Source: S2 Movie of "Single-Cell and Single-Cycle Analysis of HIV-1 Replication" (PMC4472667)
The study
The authors use live microscopy of individual infected cells, alongside population assays, to measure the timing of the later steps of the HIV-1 replication cycle.

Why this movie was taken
It is the second example of an individual MT4 cell (human T-cell line) infected with the dual-reporter virus HIV-1(MA-Cherry/Nef:GFP). GFP replaces nef and reports expression from a completely spliced viral transcript. mCherry is embedded in the Gag polyprotein, near the end of its matrix (MA) domain, and reports expression from an unspliced viral transcript. The virus is VSV-G pseudotyped and limited to a single cycle. Cells were immobilised on adhesive-coated glass. Panels: GFP upper left, RFP channel (mCherry) upper right, DIC lower left, overlay of the two fluorescent channels lower right. The printed clock runs from 16:00 to 35:24, apparently hours:minutes after infection; with 389 frames this is about 3 min per frame (the paper states 2–5 min). No scale is given.

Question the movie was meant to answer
Does each reporter's signal change over time in a single infected cell, when, and how do the two compare?

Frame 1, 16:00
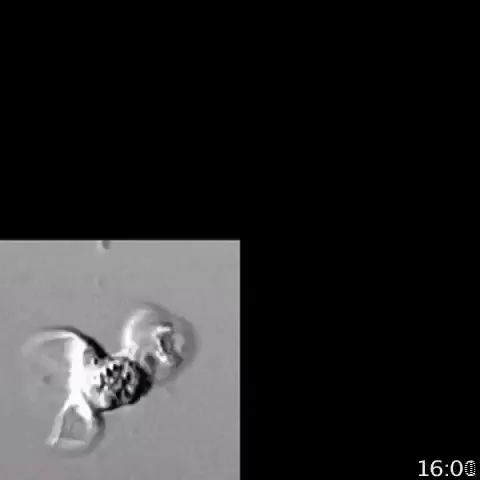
The MT4 T cell here is a host whose transcription, splicing and RNA export machinery HIV-1 borrows. VSV-G pseudotyping brings the virus in, and in general the genome is then reverse-transcribed and integrated. From other work, the provirus at first yields mainly completely spliced RNAs, which leave the nucleus like ordinary mRNAs and encode Tat, Rev and Nef. Tat boosts transcription, and once Rev accumulates it carries unspliced RNA out through CRM1, allowing Gag to be made. GFP in the nef position therefore reports the early class and mCherry within Gag the late class, so their order and spacing in one cell test how sharply this switch operates. Because infection is limited to one cycle, later signal should not come from new rounds of spread.

At 16:00 the cell shows no detectable GFP or mCherry, so neither product has risen above the detection threshold. The provirus may still be silent, or may be making too little protein, or protein whose chromophore has not yet matured. DIC shows a compact, granular body with thin, spread lamellae, consistent with a cell gripping the adhesive glass; the rounded, flattened region beside it could be another lamella or a neighbouring cell.

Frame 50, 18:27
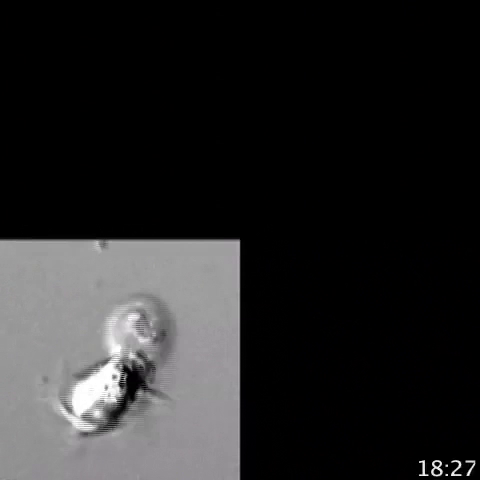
The MT4 cell is alive and vigorously motile, yet neither viral reporter rises above detection by 18:27, so the dark channels cannot be put down to a dead host. The provirus may still be silent, or Tat may not yet have built up enough to amplify transcription. Low-level early transcription would also look like this, since GFP must accumulate and mature before it can be seen.

Meanwhile the cell repeatedly remodels its edge: the broad lamellae of 16:00 withdraw, the body elongates and shortens, and new thin sheets and narrow processes form within tens of minutes. Actin polymerisation and myosin contraction probably drive this, with the adhesive glass providing grip while still letting the cell pivot.

The rounded partner now looks less like a lamella, because it keeps its smooth outline and clumped interior while staying attached as the granular body turns. It is more likely a separate cell, perhaps a swollen, dying one.

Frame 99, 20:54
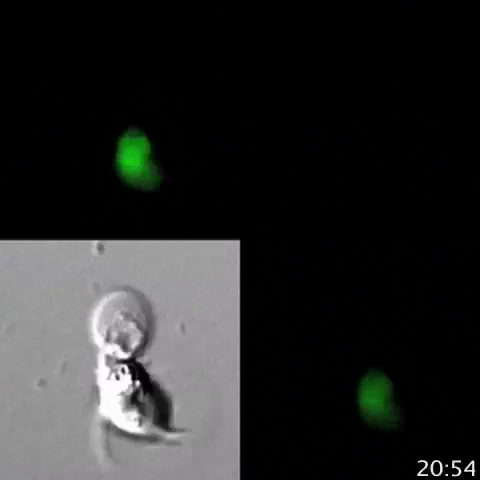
The provirus is now being expressed: completely spliced viral RNA is reaching the cytoplasm and being translated. GFP is a bare trace by 19:21 and clear from 19:27–19:30. It stays faint until 20:00, then more than doubles by 20:06 and levels off from about 20:12, roughly 45 minutes after it became clear. Such a steep rise fits Tat feeding back on its own promoter, although rounding of the cell at 20:06 could also thicken the signal. The levelling probably means slower net synthesis; GFP is still below the display limit. Since GFP takes time to fold and mature, transcription probably began before 19:15, perhaps already during the dark period around 18:27.

mCherry stays below detection almost an hour and a half after GFP became clear. Probably Rev has not yet accumulated enough to export unspliced RNA, though Gag-mCherry could also be too sparse or immature to see.

GFP fills the granular, still-motile body, except when the cell spreads at 20:42: it then withdraws from large smooth areas and its total dips for a few minutes, as expected if the spread part becomes too thin to register. The attached rounded partner stays dark, supporting a separate cell without shared cytoplasm.

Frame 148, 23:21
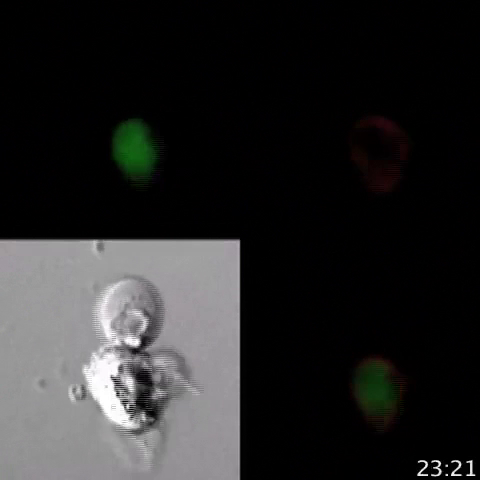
The MT4 cell has entered the late phase of viral expression: unspliced RNA is leaving the nucleus and being translated into Gag. Gag-mCherry is a bare trace from about 21:24 and definite by 21:48–21:54, almost two and a half hours after GFP became clear. It fades with GFP at 22:06, when the cell spreads thin, and returns by 22:12. The order fits Rev needing to accumulate before it can export unspliced RNA through CRM1, although mCherry maturation and detection limits could contribute to the lag.

The two products occupy different places. GFP fills the cell body, probably including the nucleus, whereas Gag-mCherry forms a crescent at 22:36 and a rim around a dark centre at 23:21. Gag is probably excluded from the large T-cell nucleus and lies in the thin cytoplasm, at the plasma membrane, or both; assembly cannot be inferred. Not every gap is nucleus: at 22:54 both proteins curve around a smooth, ring-bounded area that lacks GFP as well.

GFP shows no further rise and even sags around 22:45–22:57 before recovering, perhaps because Rev diverts transcripts from complete splicing, but shape changes affect its total. The cell keeps remodelling its lamellae, so early Gag production has not stopped its motility.

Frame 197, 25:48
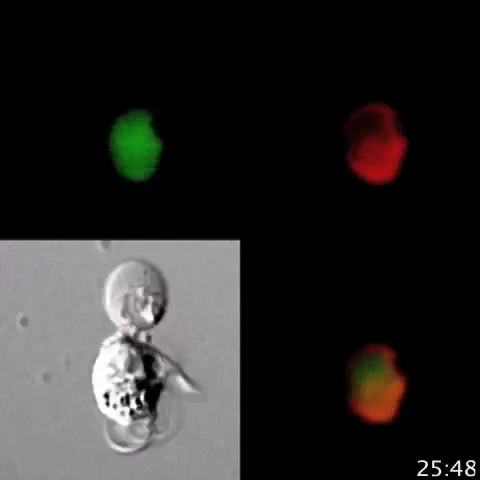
The MT4 cell is now making Gag in bulk: Gag-mCherry climbs about fourfold from the faint rim at 23:21 to a strong signal at 25:48. GFP rises only by about a third, most of it after 24:00, and brightens briefly when the body rounds up, as at 25:24. The products' diverging courses fit Rev sending more viral RNA out unspliced, but GFP's slow climb suggests that completely spliced RNA is still being made.

Gag-mCherry now fills a large cytoplasmic mass rather than only a rim, so much of it is probably still diffuse in the cytosol; any assembly at the membrane is not resolved. At 25:48 it leaves a dark, rounded zone beside the neighbour, where GFP persists, while the pitted, organelle-rich half is rich in Gag. That supports nuclear exclusion.

When the cell spreads at 23:54, both proteins vanish from a large smooth oval and GFP falls by about two-thirds for a few minutes, so thinning probably explains much of that gap. At 25:18 a Gag-bearing lobe reaches into a lamella where GFP is barely visible; membrane-bound Gag could do this, as could unequal display sensitivity.

The lamellae keep extending and retracting, so heavy Gag synthesis has not yet visibly harmed the cell. The rounded partner stays dark.

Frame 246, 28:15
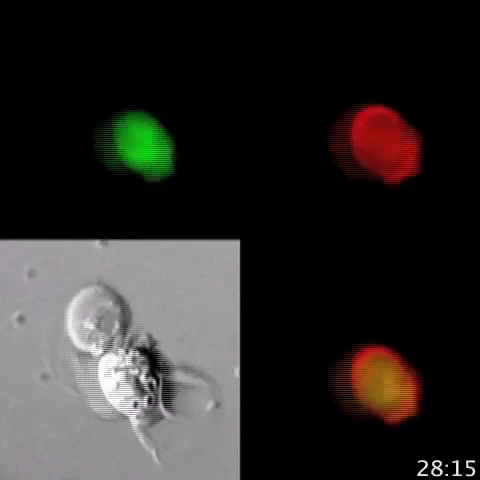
The MT4 cell keeps accumulating both viral products. Gag-mCherry rises by about two-thirds from 25:48, at nearly the same rate as in the preceding hours, so synthesis still outpaces loss. GFP leaves its early plateau and rises by about half. Because this gain spans many cell shapes, thickening is unlikely to explain it; the provirus probably still supplies completely spliced RNA after Gag production is established.

At 27:00 Gag occupies the organelle-rich half and leaves a GFP-filled zone, again supporting nuclear exclusion. At 26:36, however, a pocket is dim for both proteins, so not every Gag-poor area can be read as nucleus; a vacuole or a thin region is possible. By 27:27, and again at 28:12, Gag spreads around the body with a brighter edge extending beyond the main GFP signal. Membrane recruitment could produce this, but so could thin cytoplasm around a reoriented nucleus; assembly remains unresolved.

At 28:06 the cell stretches into a long, narrow body. Both proteins crowd into its far end, while Gag outlines the end beside the neighbour where GFP is barely visible. Within six minutes it has shortened again. The cell also swings its still-dark neighbour around it, so motility persists under heavy viral expression.

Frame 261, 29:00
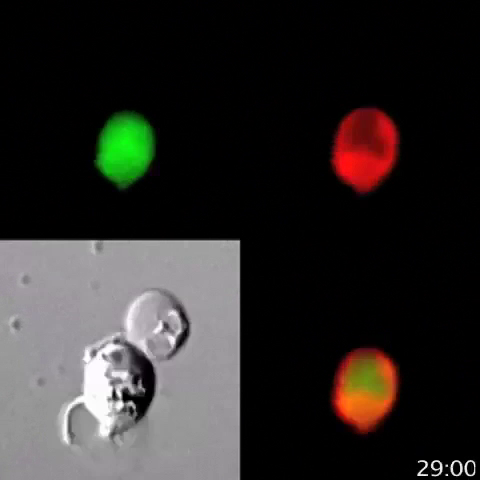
The infected MT4 cell rapidly reorients and reshapes, and this alone can explain most of the changing Gag pattern. At 28:24 Gag-mCherry surrounds a central, GFP-filled zone; by 28:36 that zone lies against one side, with a Gag-rich mass opposite, and this polarity is still clear at 29:00. A switch within about 12 minutes, without comparable loss of Gag, fits a nucleus seen from a new angle or shifting within the cell better than large-scale Gag relocation. It strengthens nuclear exclusion and weakens 28:15's edge pattern as evidence of membrane recruitment. Still, a thin Gag rim persists outside the GFP-filled zone, so some Gag may be at the membrane.

Both products brighten between 28:30 and 28:45, GFP by about a quarter and Gag-mCherry by about a sixth, and then largely hold that level as the cell rounds up at 28:54 and elongates with a curved process by 29:00. So quick a step in both is probably optical, from compaction or a change in focus, but it sits on the slower accumulation of the preceding hours. The dark neighbour swings down beside the cell and back, still attached, so the host remains strongly motile.

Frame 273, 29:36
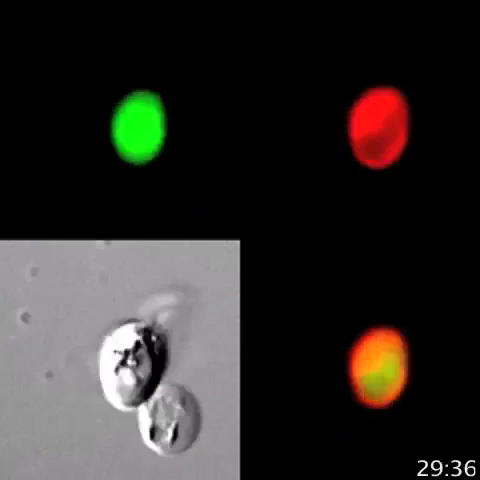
The infected MT4 cell flattens, rounds up and turns over, carrying its internal organisation with it, while both viral products gain about a tenth, continuing their slow accumulation. The Gag-poor, GFP-filled zone persists but changes position and apparent shape every few minutes. By 29:36, the neighbour has swung to the opposite side of the cell and this zone again lies toward it. Rotation of a cell with an off-centre nucleus explains this better than Gag repeatedly moving between compartments.

At 29:06, when the body is spread, a pocket dim for both proteins sits beside the zone and is gone by 29:12. A transient vacuole or locally thin cell body would exclude both proteins; the nucleus would not vanish so quickly. GFP then brightens by 29:18 as the cell compacts, probably from thickness.

At 29:24, faint Gag reaches toward an out-of-focus lamella where GFP is barely visible. This may reflect membrane-associated Gag, but unequal display sensitivity could produce it too.

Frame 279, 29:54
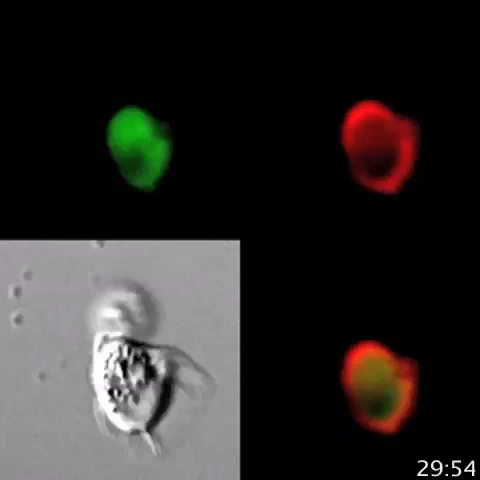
The infected MT4 cell stretches, contracts and then spreads within 18 minutes, redistributing its contents without a clear change in viral expression. At 29:42 it extends a blunt lobe, and the Gag-poor, GFP-containing zone crosses the body as a band with Gag on both sides. This fits a nucleus lying between two cytoplasmic masses. The lobe also contains GFP, so its Gag need not have been specifically recruited there. By 29:48 the cell has shortened again.

At 29:54 it spreads, GFP dims, and Gag surrounds a broad weak centre. Flattening probably explains most of the dimming; degradation is unlikely to act this quickly. A pocket poor in both proteins reappears, roughly over a smooth, granule-free area, again favouring a vacuole or thin region over nucleus.

Gag extends into a shoulder beside a lamella where GFP is faint, consistent with membrane-associated Gag but still limited by unequal display sensitivity. The dark neighbour swings around the host and is probably the blurred body at its opposite end, lifted out of focus.

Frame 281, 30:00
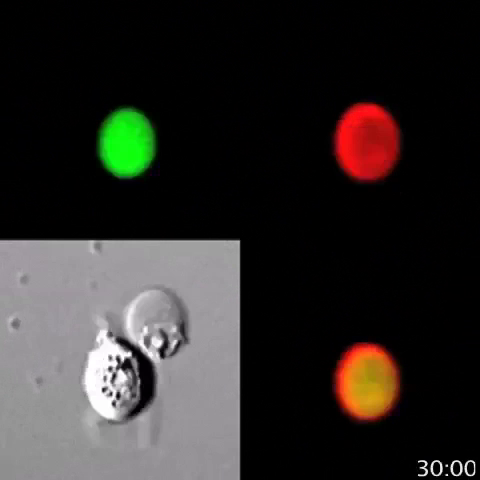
The infected MT4 cell pulls in its spread body and rounds into a compact oval within about six minutes, probably through actomyosin contraction and loss of grip on the glass. The Gag-bearing shoulder and its nearby lamella are withdrawn, leaving a small knobbed process at one end and faint sheets at the other.

GFP rebounds sharply and becomes nearly uniform. This is too fast for new synthesis and supports flattening, not degradation, as the cause of the earlier dimming. The pocket poor in both proteins vanishes as the cell thickens, favouring a thin region, although a transient vacuole is not excluded.

Gag-mCherry now covers almost the whole body, with only a shallow off-centre dip, as expected if Gag-rich cytoplasm overlies the nucleus. Its rim still extends slightly beyond GFP, compatible with Gag at the membrane, but a thin cortical layer or unequal display sensitivity could do the same.

The neighbour comes back into focus beside the host, still dark, with a smooth, clear dome and granules crowded at one pole, consistent with a swollen, dying cell.

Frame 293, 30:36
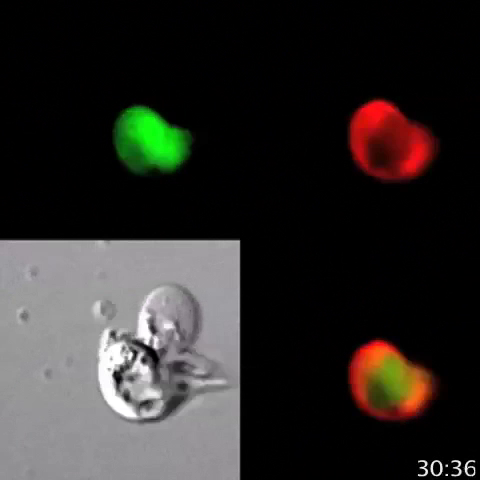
The infected MT4 cell stays contracted for about half an hour, then spreads abruptly between 30:30 and 30:36, sending narrow processes out past its neighbour. While it is compact, GFP is bright and partly at the display limit, so any new expression can be judged only as a minimum; both signals stay at or slightly above their level an hour earlier, consistent with slow accumulation. Gag-mCherry stays strong, but its weaker zone shifts from side to side between frames, again fitting a nucleus that turns with the cell.

Spreading separates the contents. A GFP-rich, Gag-poor band, probably nucleus, crosses the body, beside a pocket poor in both proteins. Such pockets have opened in several spread states since 23:54, so this one probably reflects local thinning; the smooth area and ring-like structure there also allow a vacuole. Gag stays bright along the outer edge of the pocket, where GFP is dim. That strengthens the case for some membrane-associated Gag, without showing assembly.

A knobbed process persists near the neighbour and may be a uropod. The neighbour rolls, granules briefly facing away, and stays dark.

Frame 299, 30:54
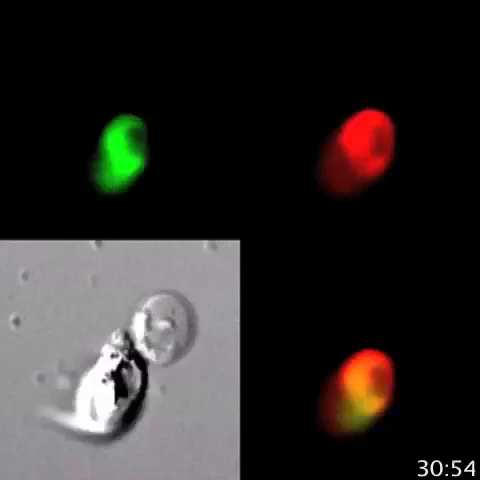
The infected MT4 cell contracts, spreads and polarises within 18 minutes; its viral signals dip as it spreads, too quickly to report a change in expression. It is compact at 30:42, when GFP is nearly uniform and a Gag-poor, GFP-filled zone, probably nucleus, lies off-centre. By 30:48 it has stretched, and a GFP-poor pocket opens over a smooth, granule-free area beside a narrow GFP-rich band.

At 30:54 the body has narrowed and turned, yet a GFP-dark pocket remains on the side near the neighbour, so a vacuole hidden by overlying cytoplasm in some orientations is plausible. Thinning still contributes: the whole cell's GFP falls by about a third at 30:48, and a vacuole that only displaced GFP would not cause that. Gag dims less than GFP there and rims the pocket, consistent with some Gag on membrane. A weak Gag lobe also reaches beyond GFP toward the lamella, though display sensitivity may differ.

The cell tapers to its knobbed process, which holds the still-dark neighbour, while a lamella spreads from the opposite end. This front–rear arrangement supports a uropod.

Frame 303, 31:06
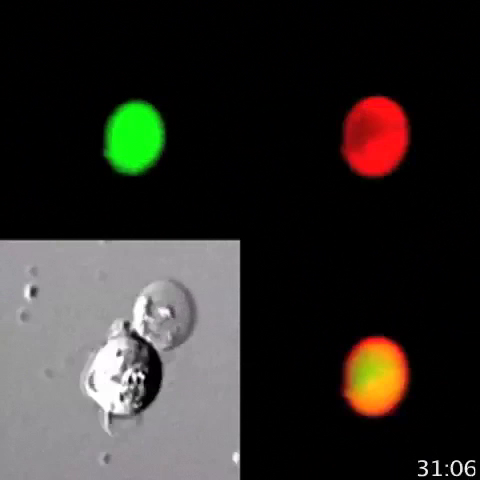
The infected MT4 cell abandons its polarised shape and contracts to a compact oval within 12 minutes, carrying both viral products inward. Both signals rebound as the body thickens, GFP by about half and Gag-mCherry by about a quarter, and end slightly above the previous compact state; the rebound is too quick to be synthesis alone. By 31:00 its leading lamella has shortened into a blunt, folded lobe, and by 31:06 only short processes and thin sheets remain. The knobbed process still holds the dark neighbour, so this probable uropod outlasts the front.

While it lasts, the folded lobe contains clear Gag-mCherry but barely detectable GFP. Membrane folds with little cytosol would favour membrane-associated Gag over soluble GFP, although display sensitivity may still differ.

At 31:00 a broad GFP-rich, Gag-poor zone, probably nucleus, fills much of the body inside a Gag rim. By 31:06 it lies off-centre, away from the neighbour, as Gag brightens over the rest; turning and thickening explain this better than synthesis. The pocket poor in both proteins is already gone by 31:00, so thinning remains as plausible as a vacuole hidden from view.

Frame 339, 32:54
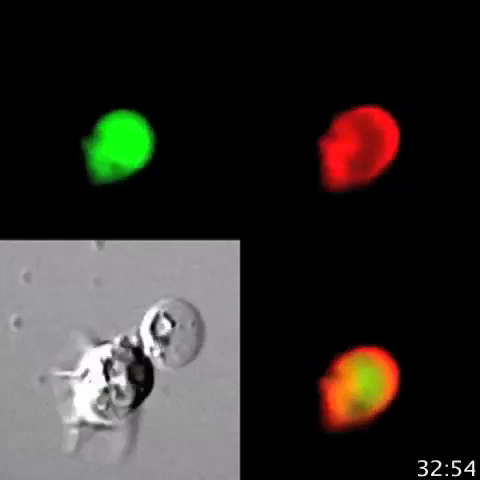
The infected MT4 cell keeps cycling between spreading and contraction while both viral products creep up by about a tenth, a minimum because much of the cell is at the display limit. By 32:18–32:36 the body is mostly compact and both proteins look bright, as expected when thickness adds up their signals. By 32:54 it has spread again, with a broad lamella and narrow processes.

The GFP-poor pocket returns at 31:42, although the body is rounded with almost no lamella. It matches a smooth, ring-bounded oval in DIC, with Gag-mCherry weakened there too. The whole cell's GFP hardly falls, unlike at 30:48, which favours a vacuole displacing GFP over the thinning left open at 31:06. The pocket is gone by 31:48, so the vacuole may have collapsed or turned under cytoplasm; a smaller one at 32:54 lies near another ring-like structure.

The presumed nucleus, rich in GFP and poor in Gag, lies at the tapered end at 32:00, then inside a Gag rim on the neighbour's side at 32:54. Gag stays strong in the spread lobe where GFP dims, compatible with some membrane association. The dark neighbour rolls but remains tethered.

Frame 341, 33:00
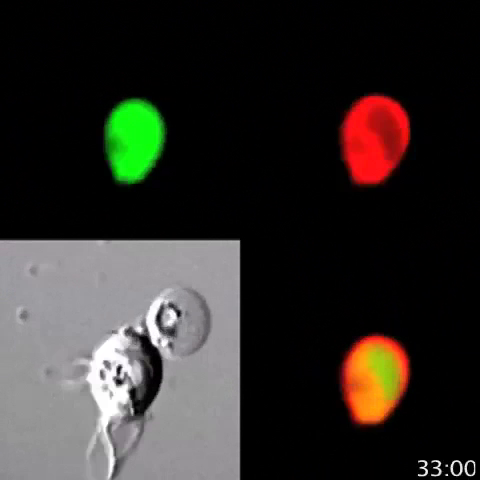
The infected MT4 cell pulls its thin lobe back into a compact, pear-shaped body within six minutes, probably by actomyosin contraction. Its broad lamella narrows into folded, looped strands opposite the neighbour, which remains dark and tethered in nearly the same place. Both viral proteins become brighter in the tapered end where the lobe was drawn in, too quickly for new synthesis and as expected from thickening. Because GFP recovers there along with Gag-mCherry, the lobe's earlier mismatch may owe more to thinness and unequal display sensitivity than to membrane-bound Gag. The looped strands carry no detectable Gag, so not every membrane fold is visibly loaded.

The Gag-poor, GFP-rich zone, probably nucleus, changes from a broad central area to a narrow one along the neighbour's side, consistent with turning or reshaping. The pocket poor in both proteins shrinks to a notch on the opposite side, near clustered pits in DIC; these could be vacuoles, partly covered by cytoplasm.

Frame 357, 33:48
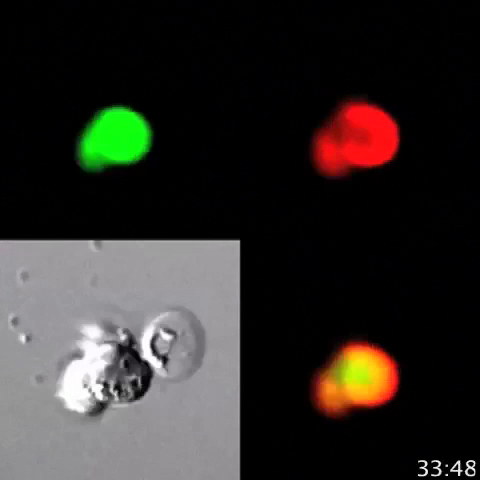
The infected MT4 cell shifts its protrusive activity around its body, then bulges on the side away from its neighbour, without a clear net change in either viral product. By 33:24 folded sheets extend from the lower end. By 33:36 a large looped lamella occupies the opposite end and the GFP-containing, Gag-poor zone, probably nucleus, bulges toward it beyond the Gag-rich body. The cell then rounds up by 33:42, and by 33:48 it pushes out a blunt, refractile lobe. Local actin protrusion or contraction-driven blebbing could form this lobe. It contains both proteins, though more dimly and out of focus, so it is cytoplasm-filled and probably lifted off the glass. Retained GFP argues against gross membrane rupture.

At 33:24 the Gag-poor zone is full of GFP and matches a smooth oval in DIC, strengthening its identity as nucleus; smoothness alone therefore cannot identify a vacuole. The zone appears nearer the centre at 33:48 as the cell reshapes. The notch poor in both proteins has gone by 33:24, consistent with cytoplasm covering it. The dark neighbour rolls but stays attached.

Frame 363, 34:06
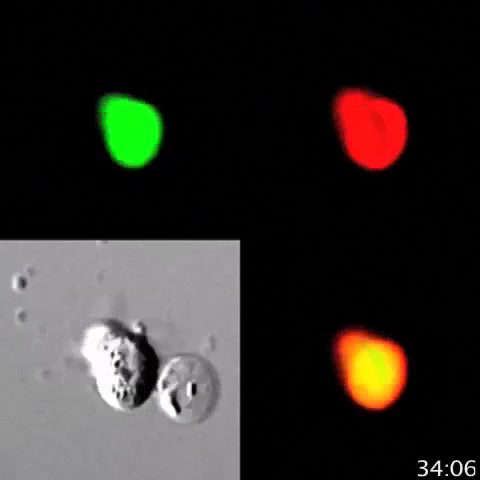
The infected MT4 cell draws in its blunt lobe, protrudes again from a neighbouring part of the same side, then contracts to an oval that still bears a short protein-filled corner, all within 18 minutes and with no clear net change in viral expression. By 33:54 the lobe has become a short taper ending in crumpled sheets with little detectable GFP or Gag, so its cytoplasm has probably flowed back into the body. By 34:00 a looped lamella and a new protein-filled lobe lie beside that site. This favours shifting actin protrusion over a single bleb, without excluding blebbing.

The Gag-poor, GFP-filled zone, probably nucleus, is a broad oval at 33:54, a slanting band at 34:00 and a faint slit at 34:06. Turning or deformation could narrow it, while thicker Gag-rich cytoplasm fills in the contrast.

The dark neighbour now touches the flank, while the knobbed process remains at the opposite end, so the earlier idea that this process tethers it looks doubtful.

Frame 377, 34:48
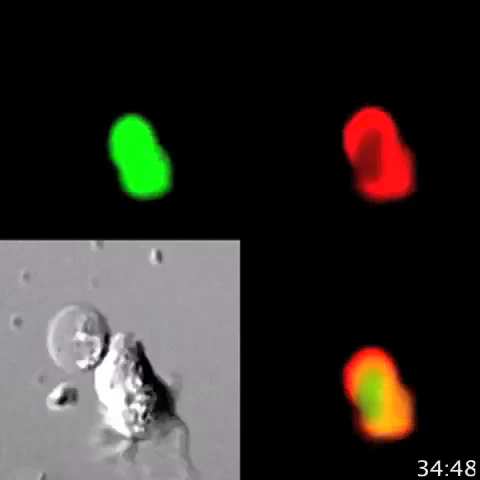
The infected MT4 cell stays contracted for roughly half an hour, then turns, stretches and polarises again, with no clear net change in either viral product, both now largely at the display limit. While it is compact, through 34:33, both proteins look bright and the Gag-poor zone is only a faint patch, as expected when Gag-rich cytoplasm overlies the nucleus.

By 34:36 the cell extends lamellae from both ends, and GFP is notched along the flank away from the neighbour while Gag-mCherry fills the same edge. Between 34:36 and 34:42 the dark neighbour swings up along the cell, still attached. A shallower notch remains at 34:42, when DIC shows large smooth, rounded areas; it could be a vacuole or a thinned region, with Gag on its membrane or in thin cytoplasm beside it.

At 34:48 a lamella with a long strand spreads from the end opposite the neighbour, and a sharp GFP-filled, Gag-poor oval, probably nucleus, lies along one flank. Gag caps the neighbour end slightly beyond GFP. In other polarised T cells Gag gathers at the uropod (PMC2965768), so this may be a Gag-rich rear, but unequal display sensitivity could also produce the cap.

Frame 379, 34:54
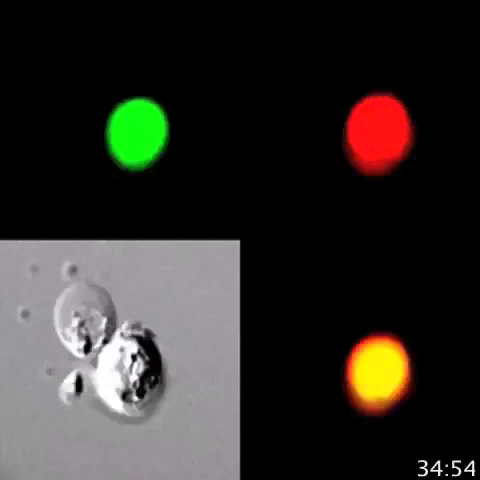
The infected MT4 cell abandons its polarised shape and rounds into a compact oval within six minutes, probably by actomyosin contraction as the front loses its grip. The lamella and its long strand withdraw toward the body, leaving a thin skirt around the former front and a small crumpled process beside the neighbour.

As the body thickens, GFP and Gag-mCherry overlap almost uniformly and the GFP-filled, Gag-poor oval disappears. That is too fast for new Gag to be made or to fill the nucleus, so Gag-rich cytoplasm has probably come to lie over it. Only a dim Gag crescent, with weaker GFP, remains at the former front, probably in its thinned edge.

The Gag cap at the neighbour end shrinks to a narrow rim. It was therefore not a lasting Gag-rich rear, or rounding and the display limit now hide it. The dark neighbour rolls but stays attached.

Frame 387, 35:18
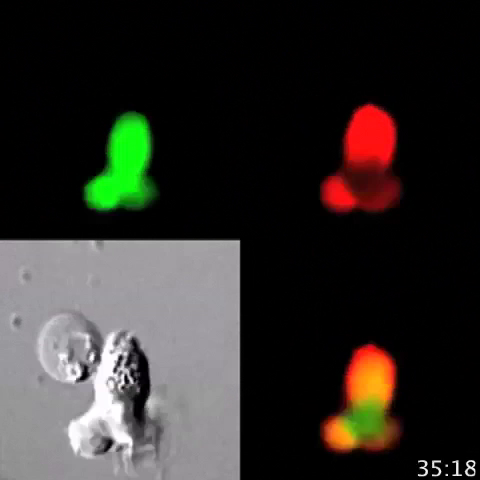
The infected MT4 cell breaks out of its rounded state and repolarises, with no clear net change in either viral product. It first bulges at the former front by 35:00 and spreads a looped lamella there by 35:06, with neither protein detectable in the loop. It is compact again by 35:12, then elongates and forks into two blunt lobes by 35:18. Both lobes contain GFP and Gag-mCherry, so cytoplasm has flowed in, probably driven by contraction as well as actin protrusion.

The Gag-poor, GFP-filled zone, probably nucleus, reappears toward this end at 35:00 and lies at the fork by 35:18, supporting the idea that rounding merely hid it. Gag fills the pitted, organelle-rich body behind. This resembles other migrating T cells, whose nucleus lies ahead of most organelles.

Gag again extends beyond GFP at the rear, so rounding probably masked the earlier cap, though membrane binding remains unproven. The dark neighbour swings along the flank and remains attached.

